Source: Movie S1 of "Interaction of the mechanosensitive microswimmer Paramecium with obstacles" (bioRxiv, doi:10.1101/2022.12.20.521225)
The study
The authors film freely swimming Paramecium tetraurelia in shallow elastomer (PDMS) pools, bare or filled with cylindrical pillars, track each cell, and measure how it moves in open fluid and near obstacles.

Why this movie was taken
It is an example of the swimming of one cell in a square lattice of pillars (surface fraction 0.14). The strain is not stated for this movie; the main experiments used wild-type stock 51. It is a single top view in dark field under red light (625 nm), so the cell and the pillar edges look bright on a dark background; no fluorescent marker. The pillars are about 300 µm across and as tall as the pool (340 µm), so cells cannot swim over them. In the tracking, an ellipse is fitted to the cell outline; the magenta ellipse and line are probably this fit and the track, but the legend does not say. Recorded at 50 frames per second (20 ms apart), played 2 times slower; the printed clock runs from 0.00 to 0.96 s. No scale bar; the camera pixel is 3.81 µm.

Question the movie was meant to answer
How do the cell's direction of travel, body orientation and speed behave over about one second among the pillars?

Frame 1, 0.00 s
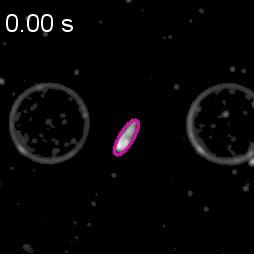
This is a single *Paramecium tetraurelia*, a ciliate that swims by beating thousands of cilia in coordinated waves. From other work, the slightly oblique power stroke drives it forward along a helix while the body spins about its long axis (PMC8208649), so heading and body axis can differ periodically. Viscosity dominates at this scale, so speed and heading follow the ciliary beat almost instantly.

Membrane voltage sets that beat. Touch at the front opens mechanosensitive channels and depolarises the cell; voltage-gated calcium channels in the ciliary membrane can then let in calcium and reverse the beat, the avoiding reaction. Touch at the rear hyperpolarises the cell through potassium channels and speeds forward swimming. The pillars test whether the cell passes freely, slides along a wall, is deflected hydrodynamically or sterically, or backs away.

At the start, the cell lies in open fluid between two neighbouring pillars, about four-fifths of a body length from the nearer wall and touching neither. Its body is slender and straight, a little under half a pillar diameter long, and angled obliquely to the line joining the pillars. Nothing here suggests wall contact is shaping its behaviour. One still image cannot reveal its speed, direction or which end is anterior; the brighter end is only scattering more light.

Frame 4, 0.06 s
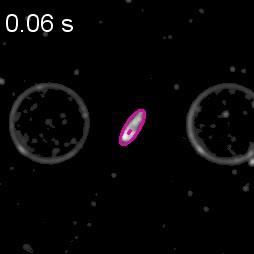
The cell is swimming steadily through the gap, lengthwise along its own axis, so its cilia are keeping up a coordinated propulsive beat. It advances roughly 40 µm, nearly a third of its body length, in 0.06 s. Using the pillar width as a scale, that is about 0.7 mm/s, with no clear acceleration or pause. Because viscosity would stop an unpropelled cell almost at once, this progress needs continuous ciliary thrust.

The dimmer end leads and is probably anterior: steady travel without reorientation fits forward swimming better than the brief reversal of an avoiding reaction. That would mean ciliary calcium is low, though voltage and calcium are not measured here.

Heading and body axis agree within a few degrees, and the tilt barely changes. The interval is probably too short to reveal helical wobble. The cell still touches neither pillar and shows no deflection, giving no sign of a mechanosensory response.

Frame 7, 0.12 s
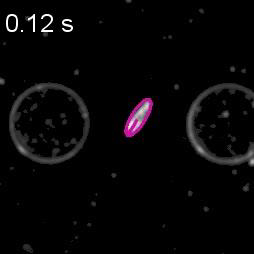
The cell keeps cruising at constant propulsion through the narrowest part of the gap. Its midpoint crosses the line joining the two pillar centres and is now almost equally far from both walls, with about one body length of fluid on each side. It covers another 40-45 µm, again at a little over 0.7 mm/s, so ciliary thrust has neither weakened nor surged.

The cell travels within a few degrees of its long axis, and the axis barely turns. In other work, *Paramecium* spins about its axis roughly once per second (PMC9946239), so 0.12 s is probably only a small part of a helical turn; the nearly straight track does not rule out a helix.

The cell passes between the pillars without veering, slowing or backing up. At this distance, the walls' hydrodynamic influence is evidently too weak to show, and no contact occurs that could trigger the mechanosensitive channels. The continued lead of the same end strengthens its identification as anterior.

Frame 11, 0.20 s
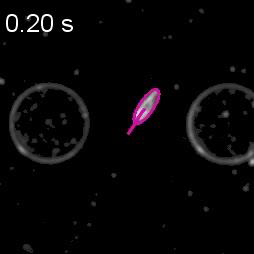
The cell is swimming out of the narrowest part of the gap with its cilia still driving it forward. Its midpoint advances about 50 µm in 0.08 s, roughly 0.65 mm/s, at most slightly slower than before. The same end leads and its front is nearly level with the far edge of the pillars, with no backing up. A lasting forward beat implies that ciliary calcium probably stays low.

The body axis swings by only about 3°, and the heading deviates from it by a few degrees. A small mismatch is expected of helical swimming, but this one is too close to tracking error to count as wobble. The body keeps its slender outline, so no large roll or tilt out of the plane shows.

The walls, about a body length away on each side at the narrowest point and slightly nearer on one side now, still cause no visible deflection.

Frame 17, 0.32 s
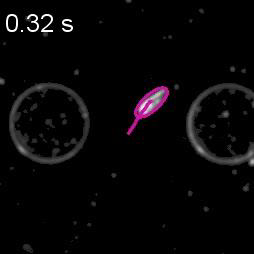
The cell brakes and starts to turn, so its cilia have stopped driving it steadily forward. Its forward speed falls over about three or four frames, from roughly 0.65 mm/s at 0.20 s to about 0.5 by 0.22-0.24 s and to a near-stall by 0.26-0.28 s. With almost no inertia to carry the cell on, this ramp probably follows a progressive change in ciliary beat. In other work, depolarised cells slow as their power stroke reorients (PMC4588038).

The slowing begins while heading and axis still agree. Only after the near-stall does the front swing clearly toward one pillar, about twice as far as the rear moves, turning the body axis by about 15° overall. The midpoint then drifts sideways, so heading and body axis diverge.

This is probably a weak avoiding reaction: a small depolarisation and ciliary calcium entry could reorient some cilia without full reversal. No sustained backing is clear. The nearest wall is still about two-thirds of a body length away, so pillar contact now is not the trigger. Spontaneous depolarisation is plausible, but this top view cannot exclude touching the floor or ceiling. The broader outline probably reflects body roll or out-of-plane tilt.

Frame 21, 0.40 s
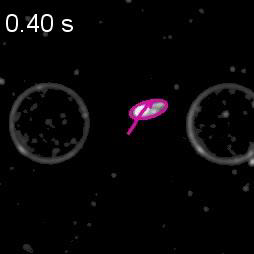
The avoiding reaction becomes clear: the cell now backs up while its front swings round. After barely moving until 0.34 s, its midpoint retreats obliquely, about 30 µm over the whole interval and mostly in the second half. That is slower than cruising, but in this viscous world it still requires backward thrust. Many cilia have therefore probably reversed, so my earlier suggestion of reorientation without full reversal now looks too weak.

The body axis turns about 25°, speeding up from roughly 4° to 7-8° per frame, for a total near 40° since braking. The backward path lies well off the body axis, which suggests that different ciliary regions are pushing unequally. In other work, staggered ciliary recovery as calcium falls swings the anterior (PMC9946239); whether recovery has begun here is not visible.

The front turns toward the nearer pillar yet remains over half a body length from it. This supports a spontaneous or unseen trigger rather than steering away from that wall.

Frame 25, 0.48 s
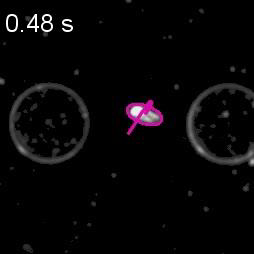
The cell continues its avoiding reaction by creeping backward while pivoting its front. Its midpoint retreats about 25 µm in 0.08 s, close to its former path, at roughly 0.3 mm/s. The axis turns another 35° or so at about 8-10° per frame, bringing the total to about 75° since braking.

The front sweeps through a much larger arc than the rear, and the midpoint now moves somewhat more sideways than backward along the axis. Slow backing with rapid rotation probably means reversed and reorienting cilia push unequally around the body. Calcium may be starting to fall, allowing some cilia to recover, but partial reversal alone could look the same. The outline also becomes broader and slightly shorter, so the body is probably rolling or tilting out of the plane as it pivots.

The front swings past the direction of the nearer pillar, coming within about 0.6 of a body length without touching it. The turn neither pauses nor reverses there, so the wall does not appear to steer it. Forward swimming has not resumed.

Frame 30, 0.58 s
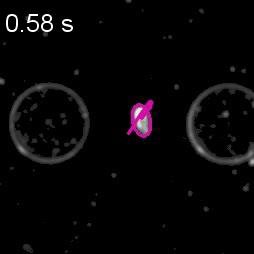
The cell keeps pivoting hard, and its drift changes from backing up to the first hint of forward motion, so ciliary recovery has probably begun. The axis turns almost 60° at about 12° per frame, faster than before, bringing the total near 135° since braking. The front sweeps about twice as far as the rear and now points more toward where the cell came from than toward either pillar.

The cell also looks a fifth shorter than while cruising (about 120 against 147 µm) and stays broad. It is therefore probably tilted out of the plane, by up to about 40° if the body is rigid, so the rotation seen from above is only a projection of a three-dimensional turn. Contraction under raised calcium could contribute. In other work, the turning cell spins faster about an axis more tilted from its body than when cruising (PMC9946239).

The midpoint drifts about 25 µm, at roughly 0.25 mm/s. Relative to the body, that drift starts sideways and slightly backward, becomes almost purely sideways, and ends mostly front-first. Much of the switch arises because the body rotates while its drift direction changes little, so it does not prove that all cilia have renormalised. Fast turning with weak translation fits the staggered recovery expected as calcium falls, with some regions beating forward before others.

Both walls are about a body length away, so neither pillar is physically turning the cell. Cruising has not resumed.

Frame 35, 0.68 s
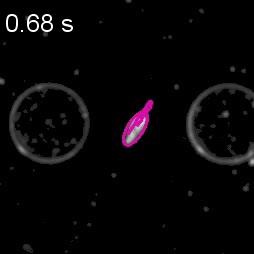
The cell is finishing its avoiding reaction and resuming forward swimming, so its cilia have probably returned to a mostly uniform forward beat. Turning eases from about 11° per frame to roughly 5-6°, while the midpoint speeds up from about 0.3 to a little over 0.5 mm/s, still below the earlier cruise. It covers nearly 40 µm. The heading starts well off the body axis and converges on it to within about 10°, with the front leading. Rotation fading as thrust rises fits the remaining ciliary regions recovering as calcium falls; in other work, this follows membrane repolarisation and calcium removal (PMC4588038).

The axis turns another 45° or so, close to 180° in total: the cell has made a U-turn and is heading back along its original path. It also looks longer and more slender again, probably as it tilts back into the image plane or rolls. It has not touched either pillar, the nearer being over three-quarters of a body length away, so the reversal remains spontaneous or triggered by something unseen.

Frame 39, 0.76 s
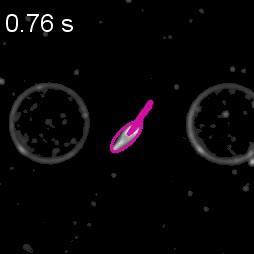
The cell has all but completed its avoiding reaction and is swimming forward again, so most of its cilia are probably back to a coordinated forward beat. Its midpoint advances about 45 µm in 0.08 s, roughly 0.55-0.6 mm/s. That is close to, but probably still a little below, the earlier 0.65-0.7 mm/s, and the steps are too uneven to show further acceleration within the interval.

Turning fades to about 3-4° per frame, adding roughly 15° in the same sense and carrying the total a little past 180°. The axis stays within about 10-15° of the heading as the front leads. This residual turn could come from the last cilia recovering as calcium falls, or from the normal sideways swing of a resumed helical path; so short a stretch cannot separate them.

The front now points obliquely past the nearer pillar, still over half a body length from its wall, with no slowing or deflection to suggest that the cell senses it.

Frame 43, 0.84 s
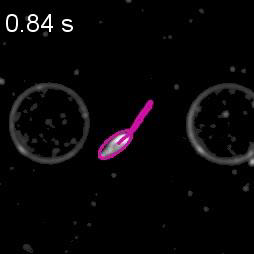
The cell is swimming forward again with only a small residual turn, so the avoiding reaction looks essentially over and most cilia are probably beating in their coordinated forward pattern. Its midpoint advances just under 50 µm in 0.08 s, about 0.6 mm/s, with no steady trend through uneven steps. Propulsion is therefore close to the earlier cruise, but whether it has fully recovered is within tracking error.

The axis turns only about 2° per frame, adding roughly 7° in the same sense. The heading stays about 10° to one side of it, which could reflect the last regions recovering as calcium falls, or ordinary helical swimming.

The extra rotation refines my earlier statement that it retraces its path: its heading now appears to diverge from the inbound line by roughly 20°. It is passing obliquely beside the nearer pillar at about half a body length, without slowing or veering away, so a mechanosensory response is still not evident.

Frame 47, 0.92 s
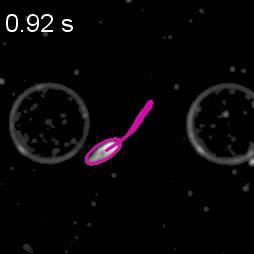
The cell has essentially recovered its forward cruise, so most cilia are probably back to the coordinated beat, with calcium low again. Its midpoint advances about 50 µm in 0.08 s, roughly 0.65 mm/s, which matches the speed before the avoiding reaction within error.

The axis still turns by about 6-8° in the same sense, close to 2° per frame, and the heading bends along with it, staying within about 10° of the axis. Because this turn has stopped fading while speed has recovered, the sideways swing of a helical path now seems somewhat more likely than late-recovering cilia. Neither is visible directly. The new course diverges from the inbound line by nearly 30°.

That course brings the cell obliquely closer to the nearer pillar: the gap roughly halves to about 30-35 µm, near a quarter of a body length. It neither slows nor veers away, and it makes no visible contact. A weak hydrodynamic pull toward the wall cannot be excluded, but the turn began farther away.

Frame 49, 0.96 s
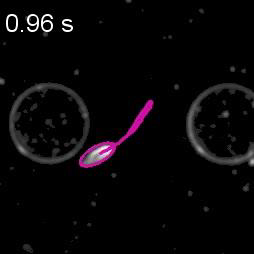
The cell keeps swimming forward along a course that brings it still closer to the nearer pillar, so its cilia are probably holding the coordinated forward beat regained after the avoiding reaction. Its midpoint covers about 25 µm in two even steps, about 0.6 mm/s and the earlier cruise within error. The axis turns by only a few degrees in the same sense, and the heading stays within a few degrees of it.

The gap to the wall narrows to about 20-30 µm. Cilia, roughly 10 µm long in other work, are not visible, but body contact is not seen. With no braking or reversal, a mechanosensory response is not evident; hydrodynamic steering remains possible.

If it kept straight on, the body would pass the wall at roughly a cilium's length, close enough for cilia to brush it, but the movie ends first. The second's one large reorientation therefore came in open fluid, from a spontaneous or unseen trigger. Speed fell first and body-heading alignment broke a few frames later, whereas the two recovered together.

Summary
*Paramecium* swims by a coordinated ciliary beat whose direction follows membrane voltage. In other work, depolarisation lets calcium into the cilia and reverses the beat; as calcium falls, cilia recover and forward swimming returns (PMC4588038). With viscosity dominating, motion follows the beat almost instantly.

Here the cell cruised between two pillars at about 0.65-0.75 mm/s until roughly 0.20 s, its body aligned with its heading. It then slowed over three or four frames to a near-stall by 0.26-0.28 s, and from about 0.32 to 0.50 s moved backward and sideways while its front swung round, an avoiding reaction. Turning seen from above was fastest around 0.48-0.60 s (about 11-13° per frame), while the body looked a fifth shorter and broader, so it probably tilted out of the plane. Turning then eased as forward motion resumed by 0.68 s. Cruise was essentially regained by 0.92 s. By 0.96 s the projected body axis had turned roughly 210° in one sense, and the cell was about 20-30 µm from a pillar, without visible contact. Voltage, calcium and individual cilia were not seen; their roles are inferred from the motion.

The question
The movie answers this clearly for one cell in one second, but says only a little about obstacles. In forward swimming (0.00-0.20 s), body and heading agree within a few degrees and speed is nearly steady. Speed then falls first, and alignment breaks only after the near-stall. During the avoiding reaction (0.32-0.58 s), the midpoint drifts backward and sideways at about 0.2-0.4 mm/s, with heading far from the axis. From 0.68 to 0.96 s both recover together, on a course nearly 30° off the reversed inbound line. The cell stays about 100 µm or more from both pillars before and during braking, so no pillar contact is seen to cause the turn; the authors' legend classes it as a typical spontaneous avoiding reaction. In other work such reactions occur about 0.2 times per second, with backing of 156 ± 81 ms and reorientation of 114 ± 66° (PMC9946239), so this backing is typical and this turn large. The close approach (0.92-0.96 s) ends before any outcome.

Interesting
1. The cell reverses without touching a pillar. In the authors' two obstacle-triggered examples (Movies S3 and S4), the front first meets the pillar; here nothing similar is seen. Spontaneous depolarisation is likely, but floor or ceiling contact is not excluded; fairly sure about the pillars, moderately about spontaneity. Side-view imaging would test contact, and comparing reversal rates in pools of different depth, or in *pawn* mutants lacking ciliary calcium current, would test the cause.

2. Rotation peaks after most of the backing, as drift passes from backward through sideways to forward. This fits cilia recovering at different times in different regions: in immobilised cells, anterior cilia recover before posterior ones, with a swirling flow (PMC9946239). The sequence is clear, but its ciliary cause here is a guess, since changing body angle alone produces much of the switch and part of the turn is out of plane. High-speed ciliary imaging with a calcium indicator could resolve the order.

3. The track keeps curving toward a pillar at about 1.5-2° per frame as speed recovers. Wall attraction is not needed: turning began farther away, and in Movie S3 the cell kept turning at a similar rate while leaving its pillar after a reversal. Helical swimming or late-recovering cilia could each do this; low confidence. Longer tracks after reversals, with and without pillars, and measurement of body roll would separate these.

